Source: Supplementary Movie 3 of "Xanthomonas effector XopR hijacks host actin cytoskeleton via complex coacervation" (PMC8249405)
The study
XopR is a protein that the plant pathogen Xanthomonas campestris pv. campestris injects into host cells, with long intrinsically disordered regions. The authors ask whether and how it affects the actin cytoskeleton of Arabidopsis, using infected seedlings and purified proteins.

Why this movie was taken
It is a test-tube experiment with no cells. 0.5 µM actin monomers (rabbit muscle actin, 10% labelled with the fluorescent dye Oregon green) are left to polymerize with 100 nM AtFH1-FH1C (a fragment of an Arabidopsis formin, an actin nucleator) and 400 nM XopR. The matching figure gives low salt, 50 mM NaCl. Only actin is labelled; the grey scale is inverted, so more actin signal looks darker. Single panel, TIRF microscopy (only signal close to the glass). The described length is 600 s; the clock, apparently min:s although marked "s", reads 02:00 in the first usable frame and 10:00 in the last. Scale bar 5 µm.

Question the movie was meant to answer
How does the actin signal change over time, in amount, shape and arrangement, when formin and XopR are both present?

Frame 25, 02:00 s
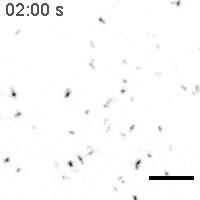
The system is a minimal actin assembly reaction, in which monomers must first form an unstable small nucleus and then add to filament ends, fastest at the barbed end. Formin overcomes the slow first step by stabilizing nuclei through its FH2 domain. In other work, AtFH1 was an unusual formin: it left the barbed end after nucleation, bound filament sides and could bundle them. XopR's long disordered regions could offer many weak contacts, so it might gather actin or formin, crosslink filaments or hinder growth. The movie probes which of these dominates as polymer accumulates.

At 2 min, nucleation has already occurred at many separate sites: some forty short actin structures, mostly about 0.5–1.3 µm long, are scattered with no connecting network. That length fits young filaments growing from 0.5 µM actin, at roughly 1 µm/min or less by known rates. The faint rods are probably single filaments or very few together. The darkest, stubby ones hold more actin in a similar length, suggesting small clusters or early bundles, though closeness to the glass also raises TIRF signal. A few have a dense end with a fainter tail or splayed prongs, perhaps filaments emerging from a shared focus. One frame cannot separate XopR's contribution from formin's.

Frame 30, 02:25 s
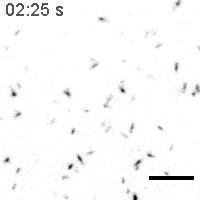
The actin is still in early assembly: short filaments are being added near the glass faster than existing ones visibly lengthen. Several structures become denser over these 25 s, and one near the right side goes from a faint trace to a compact rod about 1 µm long. It does not lengthen steadily from a point, so it probably formed in solution and settled onto the surface, perhaps with partners. At known rates, 0.5 µM actin would add only about 0.3 µm per free barbed end, too little to judge whether XopR or formin slows elongation.

Many rods swing through different angles from one moment to the next while staying in place, as expected for short, stiff polymers held at one point and driven by thermal motion. Some fan-shaped forms resolve into single rods, so the prongs I suggested were separate filaments may often be one swivelling filament blurred. Neighbouring rods have not clearly merged, so lasting bundling or network formation is not yet shown.

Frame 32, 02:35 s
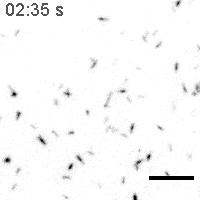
The reaction keeps adding actin to the glass, partly by capturing pieces already assembled in solution. The clearest case is a dense rod a little over 1 µm long in the left half of the field. It is there by 02:30, where nothing was visible at 02:25, and then swings from angle to angle. At known rates for 0.5 µM actin, a free barbed end would gain only about 0.1 µm in 10 s, so this rod must have settled from solution or moved in from nearby. It accounts for about a third of the actin signal gained in these 10 s. The rest is spread over many small increases that capture, growth or movement toward the glass could each explain.

The rod holds much more signal than faint rods of similar or greater length, so it is probably several filaments packed side by side. That would suggest some bundling before landing, by XopR, formin or both, though depth in the TIRF field also affects signal.

Other structures mostly pivot in place, including one near the centre that turns to a new angle. The long, faint central filament, about 1.5–1.8 µm, shows no elongation beyond measurement error. No lasting merger of neighbours is evident.

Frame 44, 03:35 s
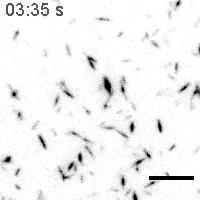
The reaction has moved from isolated short filaments to growth plus association. Several rods have lengthened: one right of centre goes from about 0.9 to 1.5 µm and becomes much denser, and a thin one near the top gains roughly 0.4 µm. That is within the roughly 0.7 µm/min expected of a free barbed end, so elongation is clearly not blocked. The added density suggests that filaments also join side by side.

Neighbours now meet as they grow and swivel. Near the centre, two short filaments approach and form a nearly continuous arc about 3 µm long, by end-to-end contact or overlap. The long faint filament, still held at one end, swings against the neighbouring rod, then separates from it. In the last 10 s, a dense body about 2 µm long appears at its free end, too fast for polymerization; it is probably a preassembled bundle captured from solution. XopR, formin or both could supply the crosslinks. Whether these contacts last remains open.

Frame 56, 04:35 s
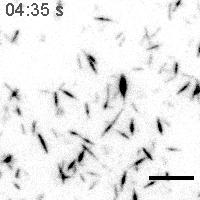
The reaction is now sorting its contacts, and some hold while others break. The central arc comes apart within about 20 s, when one half swings away, so that meeting was not a stable bundle. The dense body, in contrast, shifts about 1.7 µm onto the neighbouring rod by 03:45 and stays there for the remaining 50 s, which is the best evidence yet for lasting bundling. The union is not rigid, however. From about 04:05 a short arm opens at an acute angle from the body's upper end, probably the rod it landed on, and by 04:35 it has folded back against the shaft. The tapered, spindle-like form resembles the tactoids that crosslinked short filaments make in other systems. XopR's multivalent disordered regions could pack filaments this way, but formin side-binding could too.

Growth continues: a thin rod left of the dense body goes from about 0.8 to 1.4 µm, within the rate of a free barbed end. Another rod farther left roughly doubles its signal between 03:45 and 04:00, too abruptly for monomer addition, so it probably gained filaments sideways. The swung half of the arc extends over 1 µm toward the dense body in the last 10 s, also too fast for monomers, so it probably overlapped or joined with a loose filament there. Several rods below it now touch tip to side, perhaps the start of a network.

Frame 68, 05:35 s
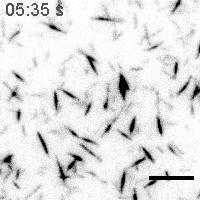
The actin is now shifting from isolated filaments to thicker, lasting bundles, while growth continues at their tips. Many rods have dense middles and faint, tapering ends, as expected if filaments overlap side by side with staggered ends. One left of centre lengthens by about 0.4 µm, consistent with continued barbed-end growth.

The spindle-shaped body persists for the whole minute and lengthens from about 2.1 to 2.7 µm. In the last 5 s it gains a lateral bulge on the same flank against which its arm had folded. The arm is probably starting to open again, although capture of another bundle would look similar. Had the two bundles fused like liquid droplets, no separate arm should remain to reopen, but one bulge is weak evidence. The body's curved link to the rod below lasts about 50 s, then becomes faint and frayed.

Below and to its left, a rod turns by 04:45 into a T-shaped contact that holds, so not every lasting contact leads to parallel alignment. A tapered rod also lands at upper left by 04:55, and a faint filament about 3 µm long abruptly joins a right-hand rod, too fast for polymerization. XopR crosslinking fits, but formin's share remains unresolved.

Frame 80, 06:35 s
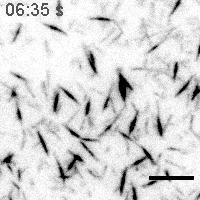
The actin is now linking its bundles into a partial network, while contacts resolve in two ways: alignment or branching. Above and left of the dense body, a forked pair closes by about 06:05, splits briefly at 06:15 and is nearly closed again at 06:35, as if crosslinkers zip neighbouring filaments together but can also let go. The dense body does the reverse. Its bulge closes at 05:40, then a side arm opens by 05:45 and keeps an acute angle for the remaining 50 s. An arm opened from the same upper end and flank at about 04:05, so this is probably the same bundle swinging on a hinge rather than a new capture. Two bundles that part again along the same line have not fused like liquid droplets; they seem to keep separate, stiff cores held by exchangeable crosslinks.

Tapered tips now meet more often: two rods left of centre hold an inverted V, and below them a chain runs by 06:35 to the dense body's lower tip. The earlier T contacts persist too. More faint, mobile filaments appear between bundles, so polymer is still accumulating, and a left-edge rod lengthens by roughly 0.5 µm, consistent with barbed-end growth. Multivalent XopR could hold both aligned and angled contacts, but formin's share remains unresolved.

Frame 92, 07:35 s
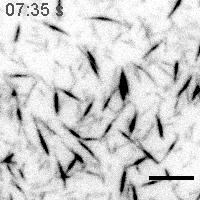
Crosslinked actin is now tightening some bundles while longer filaments tie others together. The dense body's side arm stays open until 06:40 and is folded against its shaft by 06:50. The body then remains a single spindle, with only a slight bulge around 07:15–07:30. Its crosslinks can therefore rearrange within about 10 s, probably zipping filaments into parallel contact. This fits a tactoid-like bundle, shaped by the stiffness of its filaments, better than either a rigid junction or a rounding droplet. The forked pair above and to its left splits again near 07:00 and closes by 07:15, so zipping there is still reversible.

Not every junction zips. The inverted V and the chain roughly keep their angles, perhaps because surface attachments or other contacts hold their arms. The T contact holds too, but as a hinge: one arm of its crossbar turns by about 20°.

Links are also being added. The stem of the T reaches the branched cluster below it by about 07:10 and stays in contact. A faint filament about 3 µm long joins the upper tip of the rod left of the T contact and persists from 07:05, making a fork. At lower right, a thin rod swings into tip-to-tip contact in the last 10 s. Dilute XopR crosslinks could do all of this, but formin side-binding is not excluded.

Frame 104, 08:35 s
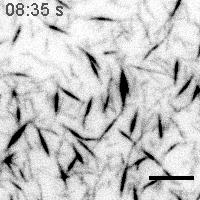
Actin keeps accumulating as faint filaments between the bundles, while large preformed bundles are captured and joined. Below the left-edge rods, a dense spindle about 3 µm long arrives within 5 s, at 07:40, far too fast for monomer addition, and keeps its shape for the next 55 s. It brings about a fifth of the signal gained in this minute. Spindles like the central dense body therefore also form in solution, so tactoid-like packing probably does not need the glass.

Joining increasingly runs end to end. The chain below the dense body becomes a smooth, curved bundle continuous with its lower tip, and the body itself lengthens from about 3.2 to 4.0 µm, probably helped by that joining. A faint filament bridges two upper-right rods in the last 10–20 s. Overlapping tapered tips, held by XopR's weak multivalent contacts or by formin side-binding, would explain this.

Bonds remain reversible. The tip-to-tip contact at lower right is lost by 07:45 and touches again near 08:00, and the zipped bundle above and left of the dense body reopens into two offset strands. The T contact holds while one arm of its crossbar turns about another 20°. Filament stiffness may be competing with modest crosslinking.

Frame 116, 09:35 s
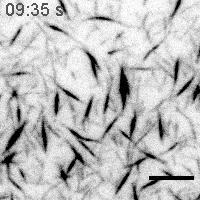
Actin is now adding thin connections between established bundles, while most dense cores lengthen only slightly, typically by about 0.2 µm. The central dense body is an exception, going from about 4.0 to 4.6 µm as its lower end tapers into the chain. Free monomer may be running low, or large bundles may be held near the glass; the frames cannot say which. More faint filaments fill the gaps between bundles, so polymer near the surface is still increasing.

The new links flicker. A faint filament about 3 µm long connects the upper-left rod to the bundle above and left of the dense body from about 09:10, too abruptly for monomer addition and so probably captured. It fades near 09:20 and is faintly back by 09:30. That bundle's two strands stay splayed. At lower left, a curved thin bundle joins the star-shaped cluster to a nearby rod at 09:15, breaks by 09:30 and is restored at 09:35.

Tip contacts remain weak: the spindle beside the large captured one swings away by 08:45 but keeps its side filament, and the chain below the dense body opens at one joint near 09:10 and reconnects. T contacts persist. Multivalent XopR binding could give such strong lateral packing but exchangeable tip links, though formin side-binding is still not excluded.

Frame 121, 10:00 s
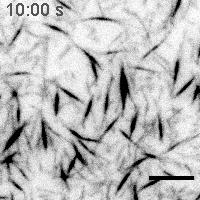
The actin system ends still knitting its bundles together, with dense cores stable and links being exchanged. At lower right, rods whose tips lay close or already touched line up within 5 s, by 09:40, into one smooth arc about 6 µm long that is still there at 10:00, though its splice thins at times. Existing bundles were therefore joined rather than extended by monomers. From 09:45–09:50 a faint filament over 3 µm long runs from a short rod to the right edge, probably captured from solution. The dense body keeps nearly the same size, about 4.6–4.7 µm long and 1 µm wide, so its elongation has slowed or paused over these 25 s.

The lower-left curved link parts at 09:40, returns 5 s later and then thins, while the small rod beside it now reaches toward the star-shaped cluster. The chain below the dense body also opens at a joint near 09:45 and closes by 10:00.

Over 8 min, scattered short filaments became tapered bundles in a partial, reversible network. Low salt would favour weak electrostatic contacts by disordered XopR, the likely crosslinker. Formin alone and XopR alone are needed to separate their roles.

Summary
Actin first nucleates and elongates, then its filaments are packed side by side and joined into a loose network. At 02:00, some forty separate structures, mostly 0.5–1.3 µm long, lie near the glass. By 03:35 rods have lengthened, some at rates expected of free barbed ends, and preassembled bundles are also settling from solution. Between 04:35 and 05:35 many rods acquire dense middles and tapered ends, as staggered, laterally bound filaments should. From 06:35 bundles meet, zip, reopen, branch or join at their tips, while long, faint filaments fill the gaps. By 10:00 compact spindles sit in a partial, changing network, including a spliced arc about 6 µm long.

Formin probably supplies many of the nuclei, and XopR's disordered, multivalent regions probably supply many of the crosslinks, favoured by low salt. That division is inferred: neither protein is labelled, and AtFH1, a non-processive nucleator that can also cap filaments [PMC6126924], bundles filaments in other work. The study's companion movies show that XopR alone forms droplets at the same low salt, and forms round clusters with AtFH1 on a membrane. Both use far more XopR than here, so they show only that XopR can be multivalent, not what it does in this reaction.

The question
Actin signal near the glass rises throughout, about 27-fold in the field average from 02:00 to 10:00, and has not clearly levelled off. In the last minutes most of the gain lies in the lighter filaments between bundles. Its shape changes from short, separate rods (02:00, 03:35) to tapered bundles (05:35), and its arrangement from scattered to partly connected (08:35, 10:00). The bundles keep mixed orientations across the field.

The movie answers this descriptive question clearly, although surface capture and clipped dark cores prevent reading signal as total polymer. It only partly answers what XopR does: growth and bundling clearly proceed in its presence, but faster or slower nucleation, and each protein's share of the bundling, need matched movies with formin alone, XopR alone and actin alone.

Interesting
The central dense body becomes more slender, from about 2.7 µm long at 05:35 to about 4.7 µm at 10:00, while its maximum width ends at about 1 µm. About half of that gain comes in one minute near 08:00–08:55, when the chain becomes continuous with its lower tip, so end-to-end joining probably contributes besides growth or sliding. The elongation is fairly sure, the mechanism is not. Capping protein and two-colour actin would separate joining, growth and sliding.

Contacts behave like hinges. The dense body's side arm opens at 04:05–04:30, folds, opens again at 05:45–06:40 and folds once more, the pair above and to its left closes and splits repeatedly, and the T contact persists as one arm of its crossbar turns about 40°. Thin tip links come and go within seconds. XopR may act as an exchangeable crosslinker between stiff bundles that do not fuse. Reversibility is well supported, XopR's role only moderately. Labelled XopR with photobleaching recovery, and a salt series, would test it.

Many late filaments stay thin beside thick bundles. Crosslinker may be trapped in early bundles, or new filaments may simply lack time to pack. This is a guess. Adding XopR late, with labelled XopR and formin, would distinguish these.

